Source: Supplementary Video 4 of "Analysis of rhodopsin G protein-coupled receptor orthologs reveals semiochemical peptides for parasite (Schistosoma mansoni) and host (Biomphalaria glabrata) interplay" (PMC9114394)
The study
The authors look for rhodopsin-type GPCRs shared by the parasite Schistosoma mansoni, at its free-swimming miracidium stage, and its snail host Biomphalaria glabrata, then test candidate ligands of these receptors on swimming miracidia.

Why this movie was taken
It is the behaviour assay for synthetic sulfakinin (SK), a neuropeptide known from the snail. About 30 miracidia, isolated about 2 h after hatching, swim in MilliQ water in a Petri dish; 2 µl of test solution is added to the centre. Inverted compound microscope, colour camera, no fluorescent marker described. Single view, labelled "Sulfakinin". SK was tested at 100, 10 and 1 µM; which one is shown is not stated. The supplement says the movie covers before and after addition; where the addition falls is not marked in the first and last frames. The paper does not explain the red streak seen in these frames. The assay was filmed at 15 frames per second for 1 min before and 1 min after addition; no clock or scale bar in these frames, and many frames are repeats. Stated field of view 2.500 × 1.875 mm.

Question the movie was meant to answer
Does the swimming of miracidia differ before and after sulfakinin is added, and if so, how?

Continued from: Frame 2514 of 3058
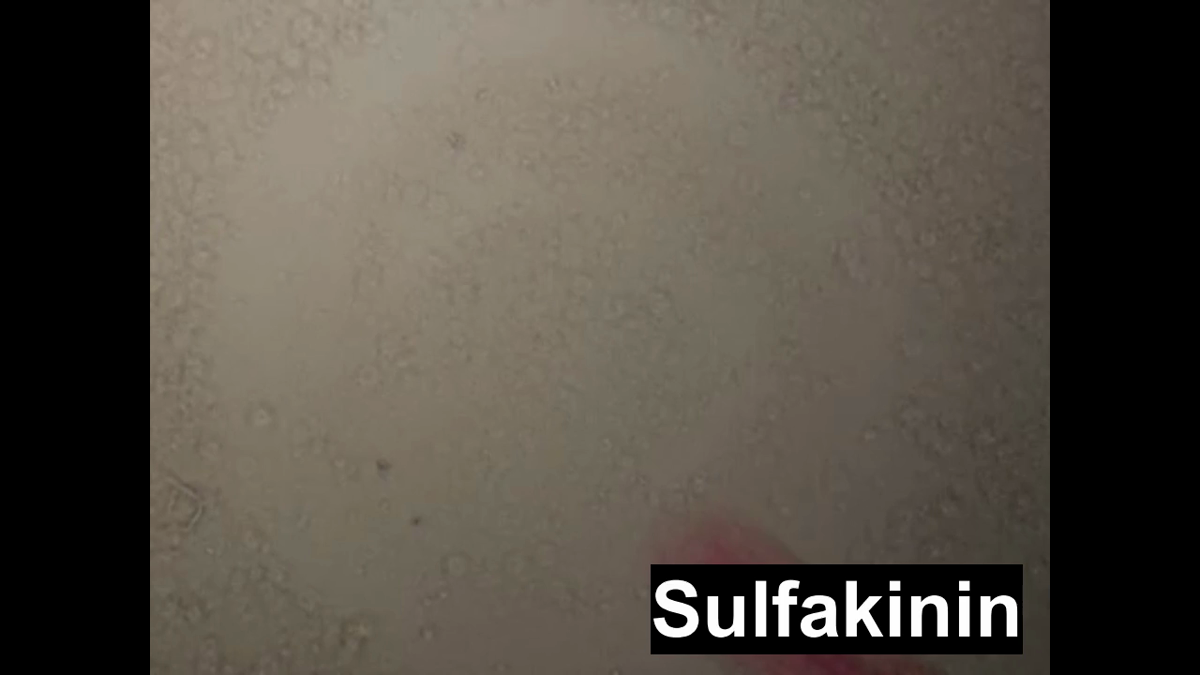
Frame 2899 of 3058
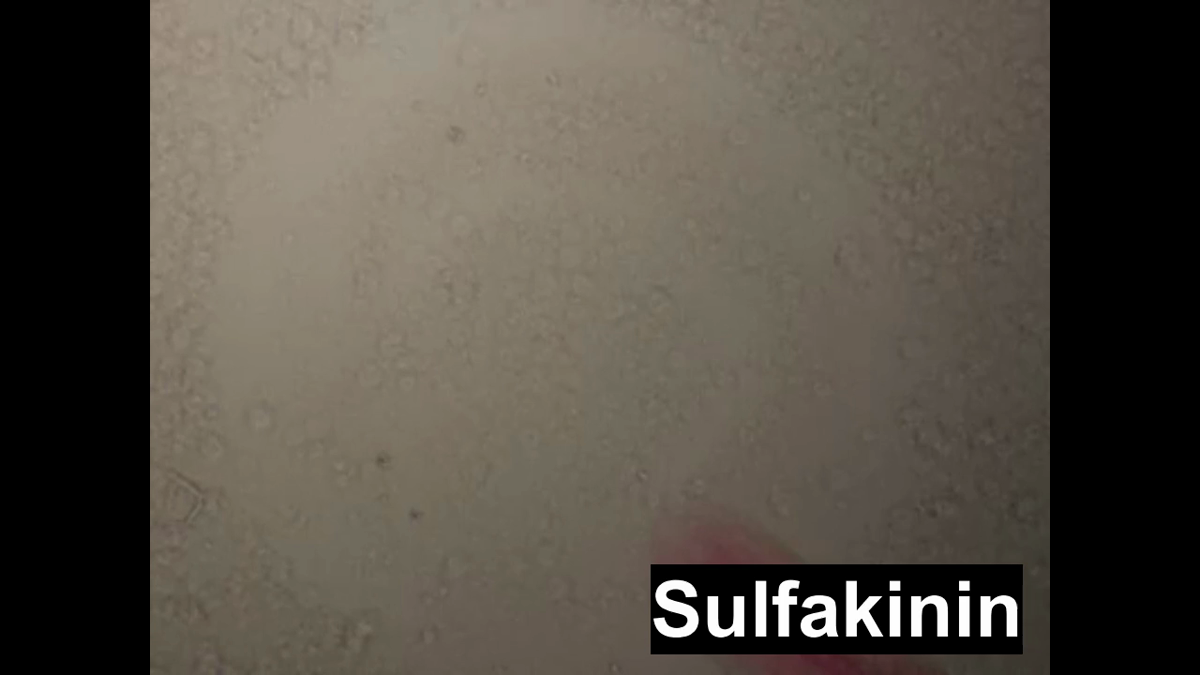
Miracidia return to straight, fast passages about 46–51 s after the drop merged, so the looping seen earlier has not become the general behaviour. After about 6 s with almost no visitor, one larva enters from the side of the paired specks, passes right beside them through the cleared patch and continues behind the label at about 1.4 mm/s, the fastest average course in the movie. Its path is nearly straight and comes within about 0.6 mm of the patch centre. A second larva, straight, slender and about 0.12–0.14 mm long, enters at the far edge about two seconds later and runs toward the label at about 1.2 mm/s, outside the patch.

Both bodies are extended, so exposure has neither paralysed these larvae nor locked them into contraction. The paired specks drift together by only about 15 µm, far too little to carry them in or out.

Neither animal turned back or slowed in the dosed water. For the last 4–5 s the field is empty, so there is still no gathering. A lasting effect of sulfakinin on swimming is not apparent, though both larvae were in view for only about a second and may have swum below any peptide.

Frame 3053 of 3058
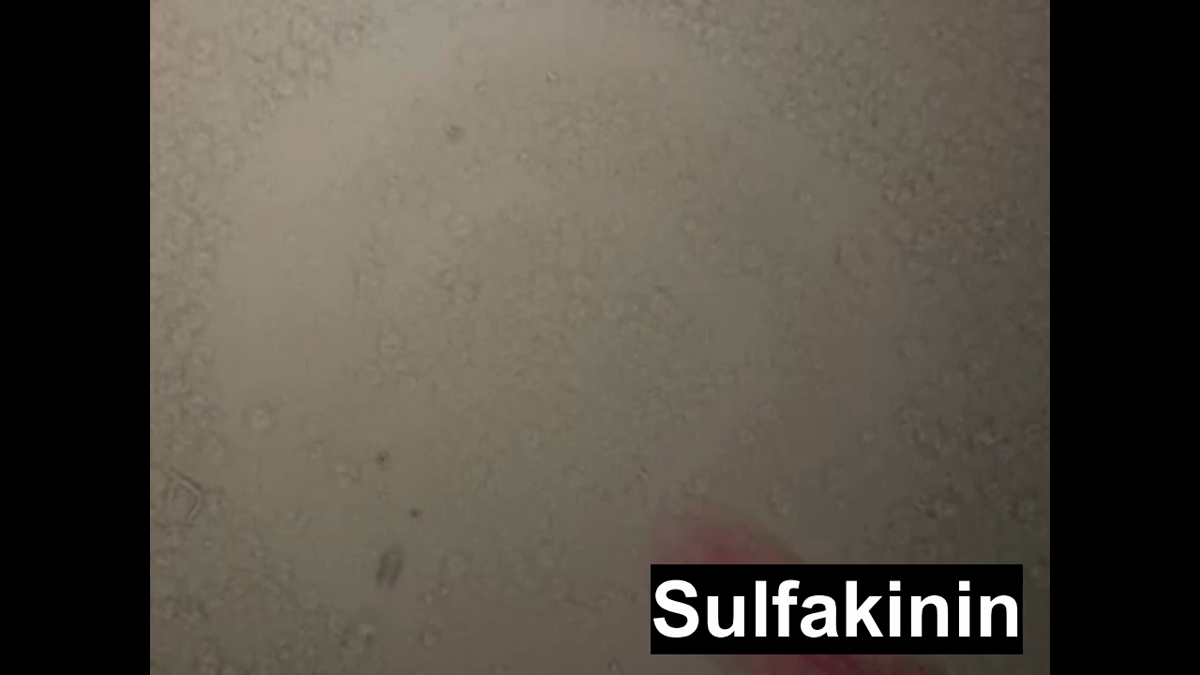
A miracidium swims into the margin of the dosed water as the post-addition minute ends, so larvae are neither excluded from this water nor generally immobilised. The field holds no larva for the rest of these 6 s, extending an empty spell of about 10 s. An extended body, about 0.11–0.12 mm long, then enters at a nearby edge and advances at about 0.8 mm/s. It is just inside the rim of the cleared patch, about 0.8 mm from its centre and beyond the nearer paired speck. Its doubled outline fits movement with frame blending. The specks shift by under 10 µm, so the water did not bring it.

A single arrival in the last samples cannot show attraction. Visits were brief both before and after addition, at most two larvae shared the field, and average speed was about 1 mm/s in both periods. One larva looped in and near the dosed water; the others passed on. I see no gross sulfakinin effect. A subtler change in turning would need many more tracks, with known exposure.

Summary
*Schistosoma mansoni* miracidia, from other work, swim with cilia, steer by bending the body wall and use sensory endings to detect snail chemicals. Times assume a two-minute clip. Distances use the stated field width; a 1 mm bar in the paper's FMRFamide film, where larvae fill a similar share of the view, suggests true sizes and speeds may be about 1.4 times larger.

Before dosing (0 to about 57 s), seven extended larvae visited the dish centre, at most two together, mostly in straight passes of 0.8–1.2 mm/s with an occasional sharp turn. Gaps lasted up to 24 s. A drop grew on the pipette and merged at about 58 s, sweeping surrounding granules into a ring and leaving a smooth patch about 1.9 mm across, while deeper specks hardly moved. This is the footprint of the sulfakinin drop. The dish was then moved so the patch lay near the middle of the view.

The first larva appeared about 16 s after release and crossed the patch straight, close to its centre. About 13 visits followed in all, some perhaps by returning animals. One larva looped in and beside the patch for about 4 s (94–98 s). Later ones again swam straight. None settled.

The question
The movie shows no gross effect of sulfakinin. Pooled speed was about 1.0 mm/s before and after, bodies were extended, and larvae crossed the dosed patch (frames 1891–1927, 2665–2689) without stopping. Larvae were in view in about 18% of samples before and 26% after, and never more than two at once. In the paper's buccalin, FMRFamide and serotonin films the field goes from fewer than one larva on average to several at a time soon after addition, most strongly for buccalin and FMRFamide. No such gathering occurs here.

A subtler effect is not excluded. Turning was strong in one larva only (2395–2497). Dose and exposure depth are unknown, the field moved after dosing (1525–1549), and no water-only film is available.

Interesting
1. One larva, 36–40 s after release, turned at about 165° per second, against about 70° in the baseline, and doubled back from inside the patch to its margin. Snail-conditioned water and a snail peptide raise turning in miracidia [PMC6358113], so this could be a local search. Confidence is low: one animal, and unstimulated larvae also turned sharply. Compare turning inside and outside the patch over many drops of peptide and of water.

2. Sulfakinin did not draw a crowd although the drop left the same kind of footprint as the buccalin and FMRFamide drops. The larvae may lack a sensitive receptor for this peptide, or the dose may have been too low. Confidence is moderate that the films differ, low on the cause, since batches and doses may differ. Run all peptides and water on one batch of larvae at matched doses.

3. Two larvae looked briefly short (0.07–0.09 mm) and were extended again within a quarter of a second, one while slowing (2119) and one at a sharp turn (2449). Contraction may help steer, but tilt toward the objective explains it as well. Confidence is low. Film larvae in a shallow chamber at high frame rate and measure length through turns.

